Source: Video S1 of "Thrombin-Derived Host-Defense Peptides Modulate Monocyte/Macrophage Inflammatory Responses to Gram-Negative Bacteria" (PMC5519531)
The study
The authors test how GKY25, a 25-amino-acid peptide from the C-terminal end of human thrombin, affects the interaction of monocytes and macrophages with Gram-negative bacteria, using cultured cells, human blood and wound material.

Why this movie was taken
It is the overview live recording of RAW 264.7 cells (mouse macrophage line) in a glass-bottom dish, in serum-free medium at 37°C and 5% CO2. E. coli BioParticles (50 µg/ml, green; pHrodo Green elsewhere in the paper, a dye that brightens in acid) and 2 µM TAMRA-labelled GKY25 (red) were added together and recording began immediately. Green and red overlap appears yellow to orange. The grey image appears to be transmitted light. Single panel; confocal, 60× lens, one image every 3 min for 2 h according to the methods. The file has more distinct frames than that interval predicts, so time per frame is unsure. No clock or scale bar is visible in the frames supplied.

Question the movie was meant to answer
Where are the particles and the peptide, relative to each other and to the cells, over time?

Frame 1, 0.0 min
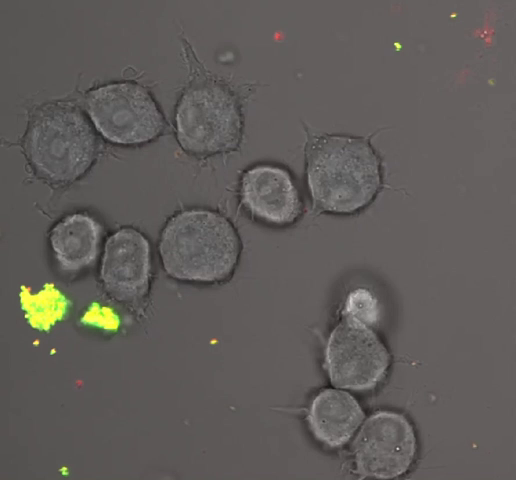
RAW 264.7 macrophages sample their surroundings with actin-driven filopodia and ruffles, bind bacteria through surface receptors, and enclose them in phagosomes that then acidify. The serum-free medium supplies no added complement or antibody, so capture here probably relies on direct recognition, for example by scavenger receptors or CD14. The E. coli BioParticles are killed bacteria, whose envelope normally carries LPS. GKY25 is known from other work to bind both LPS and monocytes or macrophages (PMC5593972), but bacterial clumping was shown for the longer 11-kDa thrombin fragment, while GKY25 killed bacteria without aggregating them (PMC7076200). The experiment asks whether GKY25 stays with the particles and whether the two enter cells together.

At the start, the peptide is already on most of the particles: TAMRA and particle signals overlap throughout two large clumps and in several small specks, while a few deposits carry peptide alone. Association is therefore fast and needs no uptake, although this frame cannot tell whether the peptide built the clumps or coated existing ones. The macrophages are adherent, many bearing filopodia, and their interiors lack clear signal from either label. One elongated cell extends a fringe of fine protrusions beside the smaller clump, a likely site of first contact. Because these extracellular clumps already shine strongly, particle brightness alone cannot be read as phagosome acidification; position relative to the cell outline must decide.

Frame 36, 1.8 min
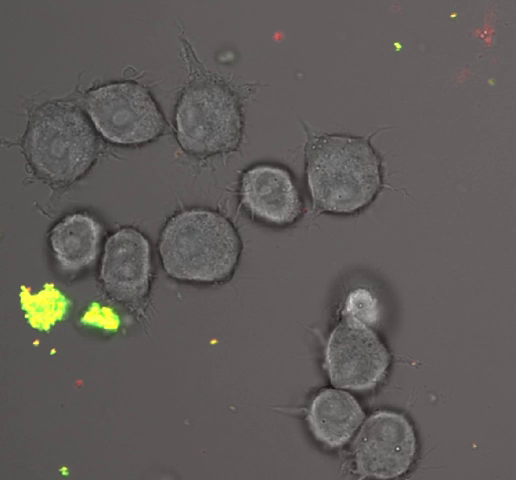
The macrophages and the peptide-coated clumps show no new step here. Filopodia, cell edges and the smallest specks all keep exactly their starting positions, which living cells at 37°C would not do, so this is the first recorded image still on display. It says nothing about whether the cells are probing or paused, or whether the specks are stuck to the glass or drifting.

The state therefore remains that of the start. TAMRA-GKY25 and particles lie together outside the cells, and no signal from either is clear inside a cell outline. The nearest possible encounter is at the elongated cell, whose fringe of fine protrusions lies beside the smaller clump. Whether peptide and particles had finished binding before recording began cannot be judged from a single image.

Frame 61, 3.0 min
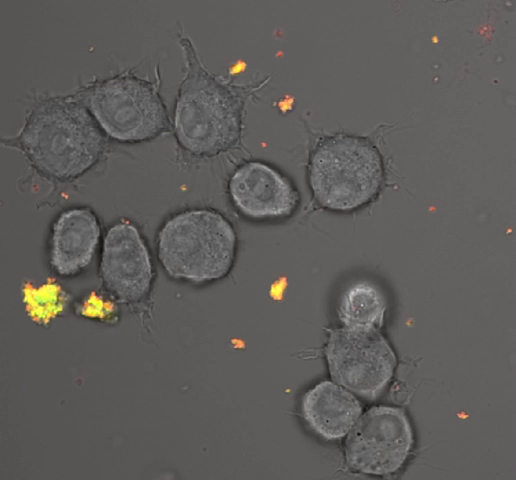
New peptide-coated aggregates are reaching the macrophages' plane, probably by settling from the medium. Several double-labelled clumps now lie between the cells, one beside the tall protrusion of an upper macrophage, while many earlier specks have gone, so most of those were loose rather than stuck to the glass.

TAMRA-GKY25 now makes up more of the signal: the new clumps are peptide-rich, and the two original clumps have gained peptide-dominated edges as their particle signal fell. Peptide may still be binding, or peptide-rich aggregates may be joining; loss of particle signal through bleaching or a focus change could also shift the balance.

The macrophages are remodelling. The small cell above the larger clump has lengthened toward it, and the smaller clump now abuts the elongated cell's base, while peptide-rich specks sit at that cell's opposite end. This is contact at most, as neither label is clearly inside a cell; a faint peptide speck over the rounded cell could be on its surface.

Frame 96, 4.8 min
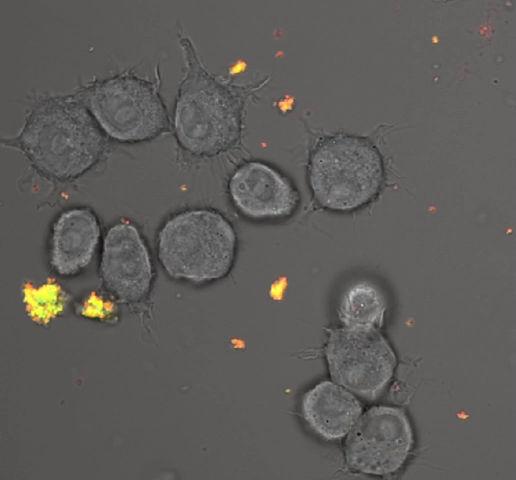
The macrophages and the peptide-particle aggregates show no change over this interval. Even filopodia and small specks, which should shift within a minute or two in living cells at 37°C, hold exactly the same positions, so this is the 3-minute image held on screen rather than a pause by the cells.

The state is therefore still early contact. TAMRA-GKY25 and particles remain together in clumps between the cells, and neither label is clearly inside a cell outline. One detail worth following is a faint speck, apparently carrying peptide, on a short protrusion of the isolated round macrophage. It may be tethered there, since filopodia can capture particles and draw them in, but nothing here shows it being pulled toward the cell.

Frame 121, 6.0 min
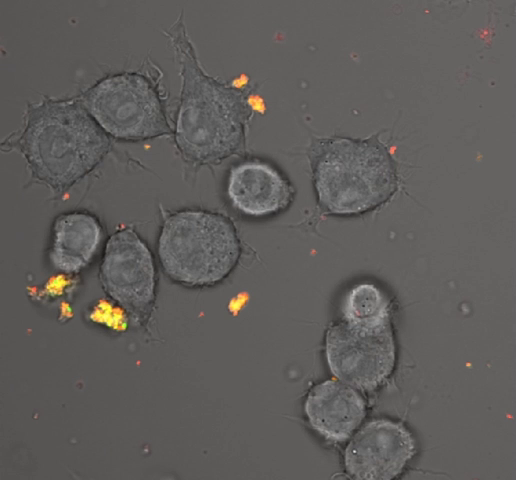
The macrophages are now making contact with the aggregates at several places, so the system is moving from encounter to binding. At the macrophage with the tall protrusion, two double-labelled aggregates now sit against its flank. One lay clear of the cell before, and the side filopodia that reached past the flank are no longer extended. That fits filopodial capture followed by retraction, although drift onto a sticky surface could also explain it.

The larger original clump has given way to a smaller mass touching the base of the small cell, plus separate fragments. Tugging by that cell could have broken it, but rolling or partial loss from focus is possible. The other clump has reshaped against the elongated cell's side. TAMRA-GKY25 stays with the particles through this rearrangement, so their association survives it.

The isolated macrophage has spread, and the faint speck I flagged on it can no longer be followed; a brighter peptide speck sits at another protrusion. Internalization is still not clear anywhere.

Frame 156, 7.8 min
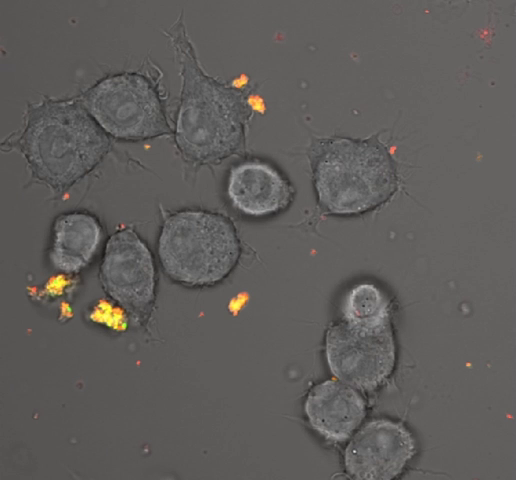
The macrophages and aggregates show no new step here. Filopodia, cell edges and even the smallest peptide specks keep exactly the same positions, which living cells at 37°C would not do, so this is probably the 6.0 min image still on display. The stillness says nothing about whether the bound aggregates are being engulfed or merely held at the surface.

The state remains surface contact, with TAMRA-GKY25 and particles together on the aggregates touching the cells. Two small sites are worth following. A double-labelled speck lies in the cleft where two macrophages of the lower chain meet, where either cell could take it up. A faint peptide signal, without obvious particle signal, lies within the outline of the small rounded cell at the top of that chain. It could be early uptake, but this cell rises above its neighbour's plane, so peptide stuck to its surface or in the fold between the two cells would look the same.

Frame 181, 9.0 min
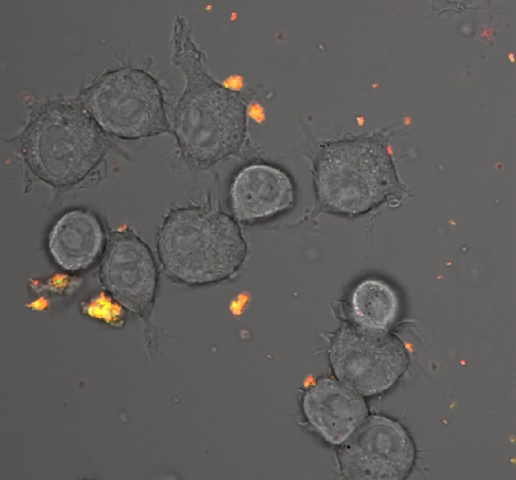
The macrophages are binding more aggregates, but uptake is still not evident. In the lower chain, two double-labelled, peptide-rich aggregates now sit against cells that lacked them, and more lie near the isolated macrophage's filopodia. Settling probably supplies these, with sticky surfaces or protrusions holding them. The isolated cell's peptide speck now lies at its edge, as expected if a protrusion drew it in, though the cell's own edge also moved.

The macrophage with the tall protrusion keeps both aggregates pressed to its flank while the protrusion becomes broader and ruffled, so its actin remodelling is not confined to the contact sites. The small cell beside the fragmented clump now looks round, without its extension toward it. That contact has apparently loosened rather than become a phagocytic cup, although a focus shift may contribute.

On the small cell topping the chain, faint peptide now lies at the margin, favouring surface attachment over the early uptake I considered. TAMRA-GKY25 still accompanies the particles.

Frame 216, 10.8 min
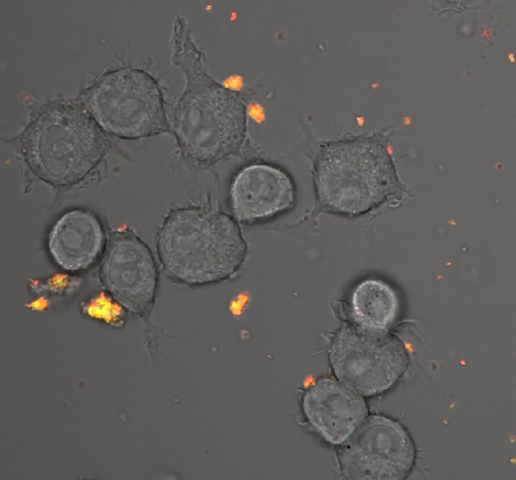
The macrophages and aggregates show no new step. Filopodia, cell edges and the smallest free specks all hold exactly the positions they had at 9.0 min, so this is most likely the same recorded image still on display, and it says nothing about whether the cells have paused.

The state remains binding without evident uptake. The elongated macrophage has aggregates at two separate sites, the large double-labelled clump along its lower flank and a small peptide-rich one at its opposite end. Its outline stays smooth beside the clump, with no visible arms of membrane reaching around it. A clump this size, a large fraction of the cell's own width, would probably have to be broken up or taken in piece by piece, whereas the small aggregate could fit in a single phagosome. The small ones on this cell and on the lower chain are therefore the likelier places for uptake to show first.

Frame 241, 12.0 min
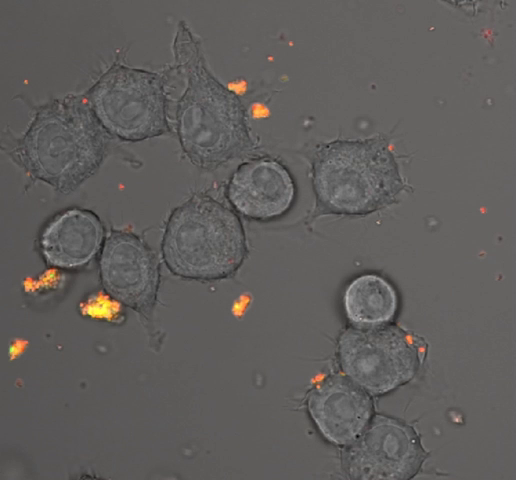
A macrophage is now wrapping membrane around a small aggregate, the first sign here of possible engulfment. The second cell of the lower chain has pushed out a thin, pointed flap where an aggregate had been bound at its edge. Two peptide-rich specks now lie within or against that flap; the second may be a fragment or a new arrival. Actin-driven ruffling around bound cargo would produce this, but the specks could still lie on top of the membrane, so closure is unproven.

Elsewhere, binding is uneven. The macrophage with the tall protrusion keeps its upper aggregate at the edge but has narrowed away from the lower one, which barely moved and may be stuck to glass or held by fine filopodia. At the small round cell, the fragments now form one elongated mass that again touches the cell's base, so that contact is renewed rather than lost; a further double-labelled aggregate has arrived well clear of it. The large clump remains outside its elongated neighbour. A faint peptide speck over the large central macrophage could be surface-bound. TAMRA-GKY25 still accompanies particles in the larger aggregates.

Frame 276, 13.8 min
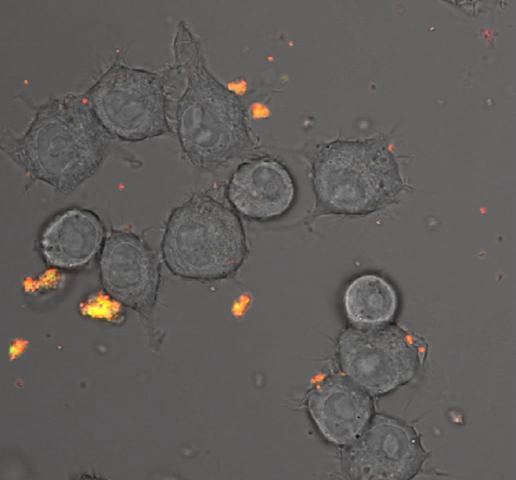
The macrophages show no new step: even the finest filopodia and the unattached specks keep their 12.0 min positions, so this is most likely the same recorded image still on display. It cannot tell us whether the flap on the second cell of the lower chain is closing over its cargo or withdrawing.

That flap remains the best candidate for uptake. Its thin outer margin runs past both specks, one where the flap meets the thicker cell body and the other farther out near its rim. The inner speck carries TAMRA-GKY25 with some particle signal, while the outer one is more strongly peptide-dominated, so the cell may be handling aggregates of different composition. If the flap is engulfing them, both should next move inward, toward the nucleus; if they merely lie on the membrane, they should stay at the edge or be left behind when it retracts.

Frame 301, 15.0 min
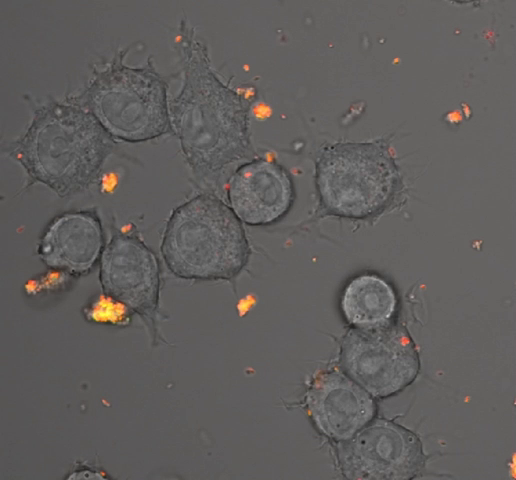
The second macrophage of the lower chain has pulled in its flap, and one aggregate now lies inside the restored cell outline, slightly closer to the nucleus. This was the behaviour expected of engulfment, and makes it the strongest candidate for uptake so far, although an aggregate riding on the upper membrane could look the same. Only a faint peptide speck remains at the rim, so the outer cargo was probably left at the surface or lost. The enclosed-looking aggregate keeps its TAMRA-GKY25 while its particle share has fallen by more than half since 12 min, so it shows no particle brightening that would suggest acidification.

The third cell of the chain has ruffled around its aggregate, which looks dimmer and more spread, as if being broken up or shifting out of focus. The small rounded central macrophage has gained peptide specks at its edge and one within its outline. The round cell beside the small clump has flattened and stays in contact with it. Fresh double-labelled aggregates keep arriving between cells.

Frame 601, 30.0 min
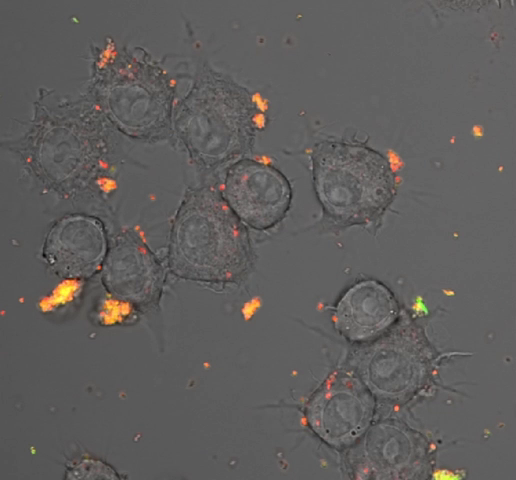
The macrophages are now accumulating cargo broadly, most likely by engulfing small pieces while large clumps stay outside. On the elongated cell, the small aggregate at its upper end breaks up early, and peptide specks then appear at and just within the margin. The large central macrophage gains discrete specks along the side facing its small neighbour, and the third chain cell resolves its diffuse aggregate into a cluster within its outline. Fine peptide puncta also appear across several cell bodies, which fits endocytic vesicles; neutrophils take up TAMRA-GKY25 without any particle (PMC5593972), so some of this may be peptide alone.

These specks are mostly TAMRA-GKY25, without particle brightening. Either acidification is still limited, cells are taking up peptide with little particle, or particle signal is lost after entry.

Bigger aggregates dock on the isolated macrophage and on the ruffled upper cell. Some late-arriving particles carry little peptide, so coating is uneven, perhaps because free peptide has run low.

The second chain cell holds its captured aggregate inside the outline in every image from 15 to 27 min, while the particle signal there falls almost to nothing. Such persistence favours true engulfment. It is missing at 30 min only, so it may have left the focal plane or been lost.

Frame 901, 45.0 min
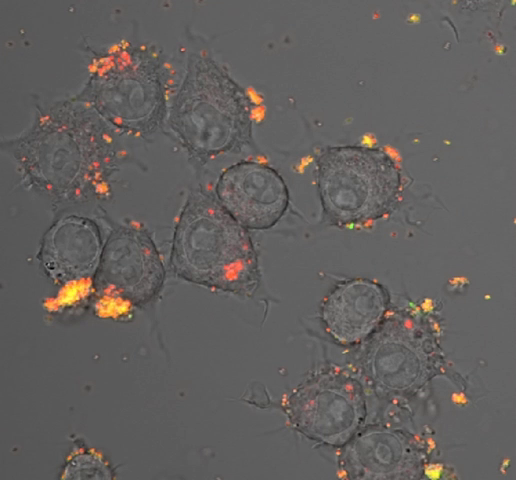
The large central macrophage has captured a whole aggregate, the most convincing uptake so far. A double-labelled clump first met its lower edge, then spread into pieces along a protruding corner, and within roughly ten minutes lay well inside the outline, nearer the nucleus. Contact, membrane advance and inward transport in that order fit actin-driven phagocytosis, although a single plane cannot prove closure.

As the aggregate entered, its particle signal faded while TAMRA-GKY25 stayed bright: the particle-to-peptide ratio held near 0.46 while it lay free, slipped to 0.29 by 42 min, then halved to 0.13 in one 3-minute step. The ruffled upper cell shows the same gradient, with peptide-dominated cargo inward and double-labelled pieces at its rim, and peptide-rich pieces now sit just inside the elongated cell above its clump, perhaps nibbled off. The round cell's outside clump kept a steady ratio meanwhile, so general bleaching cannot explain the step. An acid-brightened dye should do the opposite; an acid-quenched dye, energy transfer to TAMRA or cargo breakdown could explain the loss.

The second chain cell's aggregate, missing at 30 min, is back at the same place from 33 min onward, so it had only left the focal plane and its engulfment looks secure. Peptide-only specks may therefore have entered with particles.

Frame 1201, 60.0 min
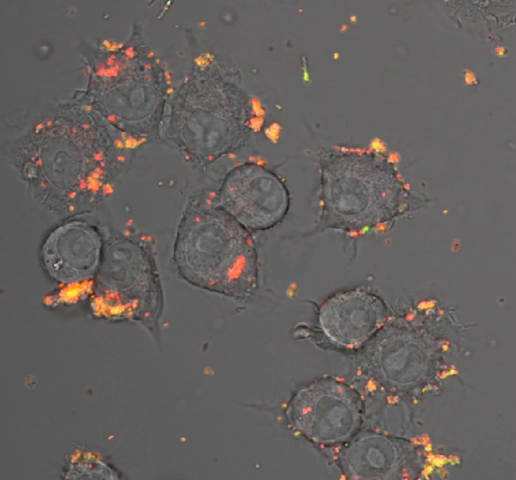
The macrophages are now consolidating cargo they have already captured while still gathering more. In the large central macrophage, the captured aggregate stays beside the nucleus as the cell's corner withdraws, and its pieces draw into a compact, elongated mass. Staying with the cell body through this retraction strengthens the case for internalization; probably phagosomes are clustering or fusing there. It still shows TAMRA-GKY25 with almost no particle signal. In the ruffled upper cell, peptide-dominated cargo likewise moves toward the nucleus, leaving double-labelled pieces at the rim.

The elongated cell spreads around its clump, which stretches across the cell's base and now lies largely within the outline, yet much of it keeps both signals. It may be lying under or on the membrane, with phagocytosis incomplete. The neighbouring clump outside the small round cell barely changes.

A new aggregate docks at the tip of the macrophage that has long held two at its flank without taking them in, so contact alone does not ensure uptake. A few particle-rich, peptide-poor pieces still arrive, as coating remains uneven.

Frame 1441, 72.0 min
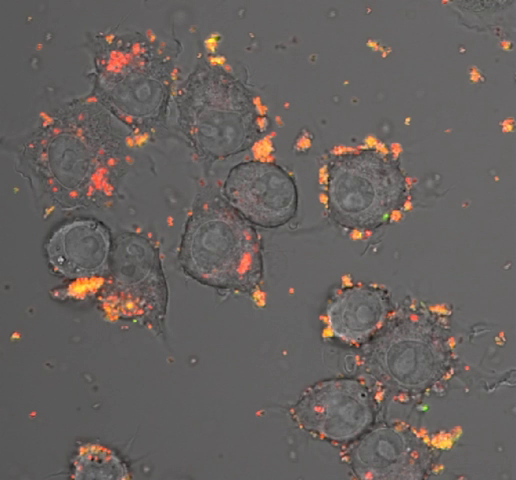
The macrophages are processing captured cargo while their surfaces load with more than they take in. In the elongated cell, the clump at its base breaks from a continuous mass into many separate pieces within the outline, several now dominated by TAMRA-GKY25. This favours the piecemeal uptake I suspected, while its neighbour's outside clump stays compact and keeps both signals. In the large cell below the ruffled upper one, the cluster beside the nucleus likewise loses particle signal within minutes and keeps peptide, so the loss again follows position in the cell rather than time alone.

The isolated macrophage withdraws its pointed corners and rounds up, gaining a nearly complete rim of double-labelled aggregates, yet its interior stays almost clear. The small cell topping the chain gains a similar rim. Binding therefore outpaces engulfment in these cells, perhaps because the aggregates remain tethered to glass or phagocytic cups stall. One peptide-poor, bacterium-sized particle stays near the isolated cell's edge, so particles can also attach without detectable peptide.

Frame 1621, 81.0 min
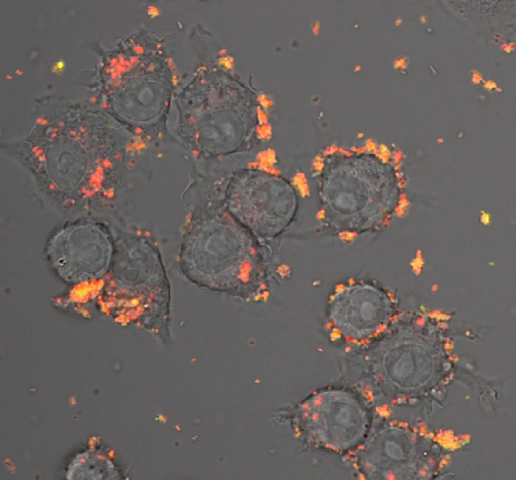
The macrophages keep filling their surfaces with aggregates, while uptake proceeds in small pieces. In the pointed third cell of the lower chain, a single peptide-rich spot gives way to several separate specks within the outline, most dominated by TAMRA-GKY25. Cargo breakup or additional small uptake events would both explain this.

The isolated macrophage's peptide-poor particle is informative. It lies just inside the cell edge, dims over successive minutes and disappears, with no peptide signal replacing it. If it was engulfed, energy transfer to TAMRA cannot be the only cause of particle-signal loss, and quenching or breakdown in a phagosome gains support; detachment or leaving the focal plane remains possible. Most of this cell's rim aggregates stay outside with both signals, so binding still exceeds engulfment.

The large central macrophage retains its compact peptide-dominated cargo beside the nucleus. The elongated cell's clump still keeps both signals in places, so its processing remains incomplete, while its neighbour's outside clump persists.

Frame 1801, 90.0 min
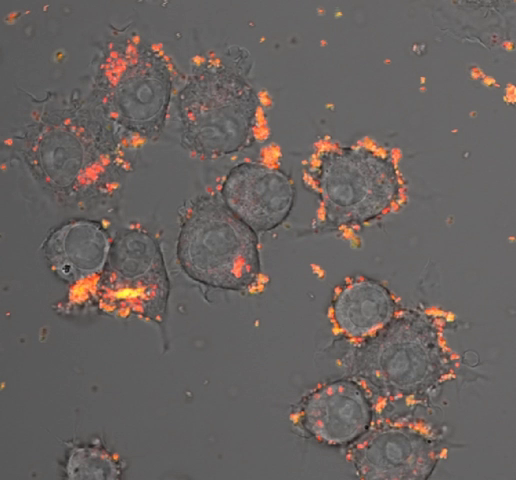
The macrophages are still binding aggregates faster than they engulf them. The isolated macrophage gains a double-labelled aggregate that approaches its flank, attaches by 84 min and then lies along the rim; another docks at its lower edge. Its interior shows only sparse specks, so its surface receptors or sticky contacts hold far more cargo than its phagocytic cups close over. The large central macrophage likewise adds a nearby free aggregate to its corner, while its older TAMRA-GKY25-dominated cargo stays beside the nucleus. In the ruffled upper cell, peptide-rich cargo resolves into rounded spots, probably separate phagosomes or endosomes.

The elongated cell behaves differently: part of its clump becomes a continuous bar whose particle signal climbs at both steps from 84 to 90 min. Acidification could brighten pHrodo, and the neighbour's outside clump does not brighten with it, so a field-wide change in focus or illumination is not enough. A dense part of the clump moving into the focal plane remains possible. My 72.0 min reading of piecemeal uptake there is therefore weakened, because much of this material may lie under or against the cell.

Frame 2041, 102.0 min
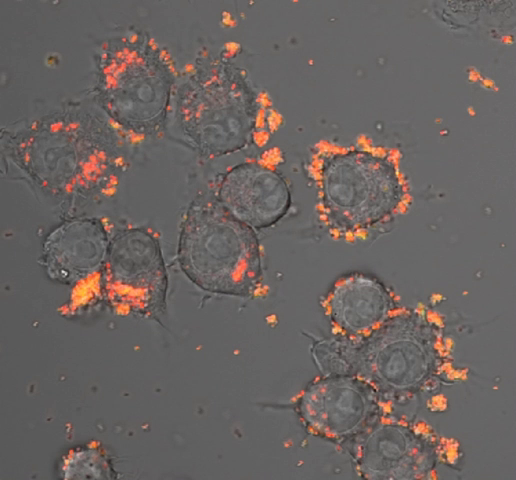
The macrophages are distributing cargo they already hold while their surfaces go on collecting aggregates. In the large cell below the ruffled upper one, the TAMRA-GKY25-rich cluster beside the nucleus loosens into separate rounded spots, probably phagosomes or endosomes dividing or moving apart. The large central macrophage keeps its elongated, peptide-dominated cargo in place.

The macrophage that once bore the tall protrusion starts to fill. Its interior was almost clear for over an hour of contact with flank aggregates, yet from 90 to 102 min peptide-dominated specks multiply above and beside its nucleus, with little particle signal, so its uptake was delayed rather than absent.

In the elongated cell, the strong particle signal has roughly halved by 96 min and the clump becomes increasingly peptide-dominated, while its neighbour's outside clump keeps both signals. The brightening I noted at 90.0 min was therefore transient and is poor evidence for sustained acidification.

The isolated macrophage withdraws its lower corner, and bound aggregates now ring it almost completely, with few specks inside. Bulky aggregates also dock on the lower chain, where one cell extends a broad lobe without visible cargo, so membrane ruffling is not always phagocytic. One rod-shaped, apparently peptide-free particle near the chain at 93 min is gone by 96 min.

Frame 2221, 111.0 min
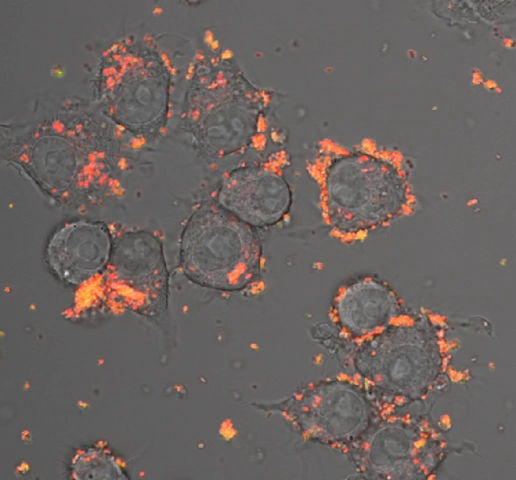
The macrophages keep loading their surfaces, and two that were slow to engulf now take up cargo. The cell that once bore the tall protrusion holds more and more peptide-dominated specks around its nucleus; its topmost flank aggregate comes away by 105 min, and it then spreads a corner there with small pieces within. The isolated macrophage keeps its rim, but peptide-dominated specks now gather beneath it in two places, so some rim cargo is probably entering.

The second chain cell withdraws its cargo-free lobe by 105 min, leaving small ruffles, so that lobe was transient exploration rather than a phagocytic cup. The third cell shows many peptide-dominated specks beside its nucleus at 105 and 108 min, then fewer, larger spots as it tapers into its tail. Endosomes may be clustering or fusing, though a focus shift would look similar.

Bulky docked cargo is not always secure: the aggregate at the fourth chain cell's flank is gone by 105 min. Double-labelled pieces later lie within that cell's outline, but they cannot be traced to it.

A particle-rich speck away from any cell brightens by 105 min and then dims, so particle brightness alone again cannot report acidification. The large central cell retains its TAMRA-GKY25-dominated cargo, consistent with stable internalization.

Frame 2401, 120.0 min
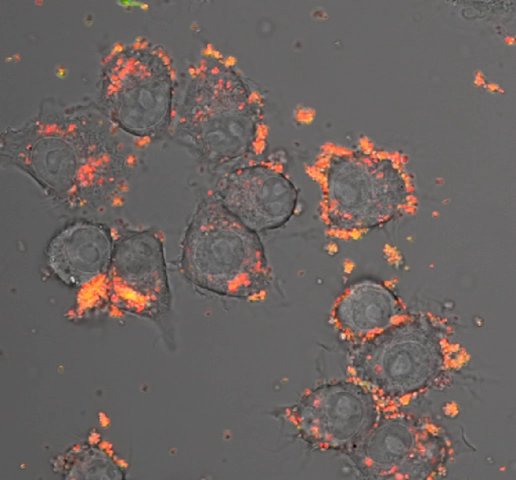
The macrophages end the recording with crowded surfaces and continuing uptake. The cell that once bore the tall protrusion keeps many TAMRA-GKY25-dominated spots around its nucleus, with less bulky cargo left at its flank, and the isolated macrophage shows peptide-dominated spots just inside its rim. Most of that rim still carries both signals outside the cell, so binding exceeds engulfment there.

The second chain cell's flank cargo becomes a compact double-labelled mass, while only a few peptide-dominated spots lie beside its nucleus. Aggregates also arrive between this chain and the isolated macrophage, but most remain free. A loose aggregate abuts the bulky piece on the small rounded central cell at 114 min, lies clear of it at 117 min, and a similar one is farther off at 120 min. That contact was brief, while the bound piece dims but keeps its base on the cell.

The third chain cell shortens its tail yet keeps its internal spots, and the large central cell retains its compact cargo, as expected of internalized material.

The elongated cell's clump regains some particle signal in a band, while its neighbour's outside clump becomes slowly more peptide-dominated. This weakens my 72.0 and 102.0 min use of that pair as evidence for processing inside the cell. Particles and peptide mostly remain together at surfaces, and a late peptide-poor piece confirms that coating is incomplete.

